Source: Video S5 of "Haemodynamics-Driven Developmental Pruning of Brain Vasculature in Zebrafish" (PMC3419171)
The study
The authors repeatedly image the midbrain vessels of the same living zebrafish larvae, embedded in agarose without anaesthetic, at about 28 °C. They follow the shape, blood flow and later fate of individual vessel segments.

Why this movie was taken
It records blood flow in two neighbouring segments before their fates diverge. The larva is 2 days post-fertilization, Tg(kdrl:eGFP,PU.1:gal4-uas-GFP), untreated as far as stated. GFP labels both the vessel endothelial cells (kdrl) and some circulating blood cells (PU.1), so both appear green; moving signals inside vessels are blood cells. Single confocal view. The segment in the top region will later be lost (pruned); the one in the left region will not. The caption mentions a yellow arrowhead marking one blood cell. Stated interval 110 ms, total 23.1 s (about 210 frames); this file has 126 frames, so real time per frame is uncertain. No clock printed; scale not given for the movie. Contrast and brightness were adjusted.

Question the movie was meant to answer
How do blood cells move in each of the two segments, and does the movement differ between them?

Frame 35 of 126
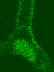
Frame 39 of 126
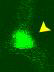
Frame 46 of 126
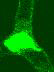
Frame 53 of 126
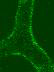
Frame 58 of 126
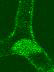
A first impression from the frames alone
A labelled cell enters the open, doomed segment, then comes back out and turns toward the persisting segment. Seen: the marked cell fills the fork at frame 39, lies up in the doomed segment at frame 40, and at frame 43 has its lower end bending into the persisting segment; it is gone at frame 44. The walls are at normal spacing before and after. Inference: the pressure drop along this segment is small and changes sign while its structure still looks intact, so a flow difference precedes visible collapse. Link to known work: low or oscillating flow is associated with vessel regression elsewhere. It rests on one cell, and the long body at frame 43 could be two cells in file.

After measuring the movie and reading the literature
Blood cell reverses in a soon-pruned brain vessel
In a two-day-old zebrafish brain, one of the two labelled signals seen entering a vessel that will later be lost appears to come back out, which is what the authors made the movie to show, although it happens while the tissue briefly shifts out of the imaging plane.

What cannot be settled comes first. At this frame rate a second cell arriving from above at frame 43 is not excluded, nothing here measures pressure, and the one test linking the reversal to tissue movement came out negative (1 of 2 entries in a dip, P = 0.23).

The observation itself holds. One marked cell fills the fork at frame 39, occupies the doomed segment at 40-42, and at 43 the signal extends down and bends toward the persisting segment; at 44 it is gone. It is one of only two entries into that segment. The other, a dim body, rises from frame 45 to 52 and is not seen to return. So 1 of 2 reverses. In the neighbour, 6 of 6 next-frame pairs run right to left and none the other way. The contrast the movie was meant to show is present, on very small numbers and in one larva.

The first reader's wall statement needs correction. The walls are normal before and after, but during the event their contrast drops to 0.02, at frame 39, with a matching dip at frame 85. The tissue appears to leave the imaging plane. In Video S6, the only other flow movie, the vessel shifts up to about 10 pixels every 40 frames. Whether the larva or the instrument does this is unknown. It is a caution about the clip, not an explanation of the reversal.

The source paper already has the finding. Its caption names this cell's bi-directional movement. Fig 5C shows line scans of the same segment reversing beside a unidirectional neighbour, 14 of 20 pruned segments were bidirectional, and beads in plasma reverse as well (Fig S10B). Fig S6 draws the pruned link with a two-headed arrow where both flanking vessels run the same way, 87/87, which fits a small pressure difference but does not measure one. That flow falls before diameter rests on the paper's 12 of 12 cases, not on this clip. Fig 5B also shows the doomed segment near its neighbour's speed at two early times, so its flow was variable rather than always low.

The nearest paper is the source itself; PMC4401640 states the general rule about low or oscillating flow, and PMC9270315 models oscillation in a redundant vessel. What is left is one unmentioned coincidence with tissue movement, n=1.

Verdict: observation confirmed; interpretation partly supported by this clip and better supported by the paper's other data; in the source paper; low interest.

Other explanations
(a) Two cells in file, the one at f43 coming from the far end: about 15%; not excluded. It would still be one downward passage, but not one cell turning back. (b) The reversal was helped by tissue movement (can be true together with the main reading): about 6%. For: contrast bottoms at f39. Against: 1 of 2 top entries starts in a dip, chance 0.23; only 1 of 3 cell events in dips enters the doomed segment (approximate counts); no cell crosses in the second trough; line scans and beads show reversal independently of this clip, though whether tissue moved in those is not shown. (c) Apparent reversal from tissue displacement alone: about 3%; the signal moves by tens of pixels inside the lumen, and main-movie outlines show no consistent lateral shift, although registration is unreliable at the troughs, where correlation falls to about 0.1. (d) Raster stretch may lengthen the body at f43; inference, scan direction unknown.

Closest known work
Nearest: PMC3419171 (opened), same cell, same conclusion. Left over: only that the arrowed event coincides with a tissue excursion, n=1. PMC4401640 (opened at keywords): states that cells move from low- or oscillatory-flow segments to high-flow ones; mouse retina and zebrafish; general rule the same. PMC9270315 (opened at keywords): model of oscillation in a redundant vessel between two flow branches; possible mechanism, no zebrafish data in the passages read. PMC3795766 and PMC8318303 (opened at keywords, no match for reversal terms): flow changes with zebrafish eye vessel and caudal vein pruning, from abstracts. PMC13561423 (abstract only): shear, diameter, pressure in pruning.

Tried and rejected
Repeated or looped frames: none. Dip versus doomed-segment entry: 1 of 2 in a dip, P = 0.23, not supported. Lateral drift of S5: no consistent shift while the walls are visible; an axial shift is inferred. S6 as a flow test: 4 clear cells (f30, 80, 97, 123), 2 during excursions, single frames, no direction readable; its f128 is blank. Heart phase: not run, frame time uncertain. Literature on movement-linked reversal and rhythmic head motion: nothing relevant in two searches.

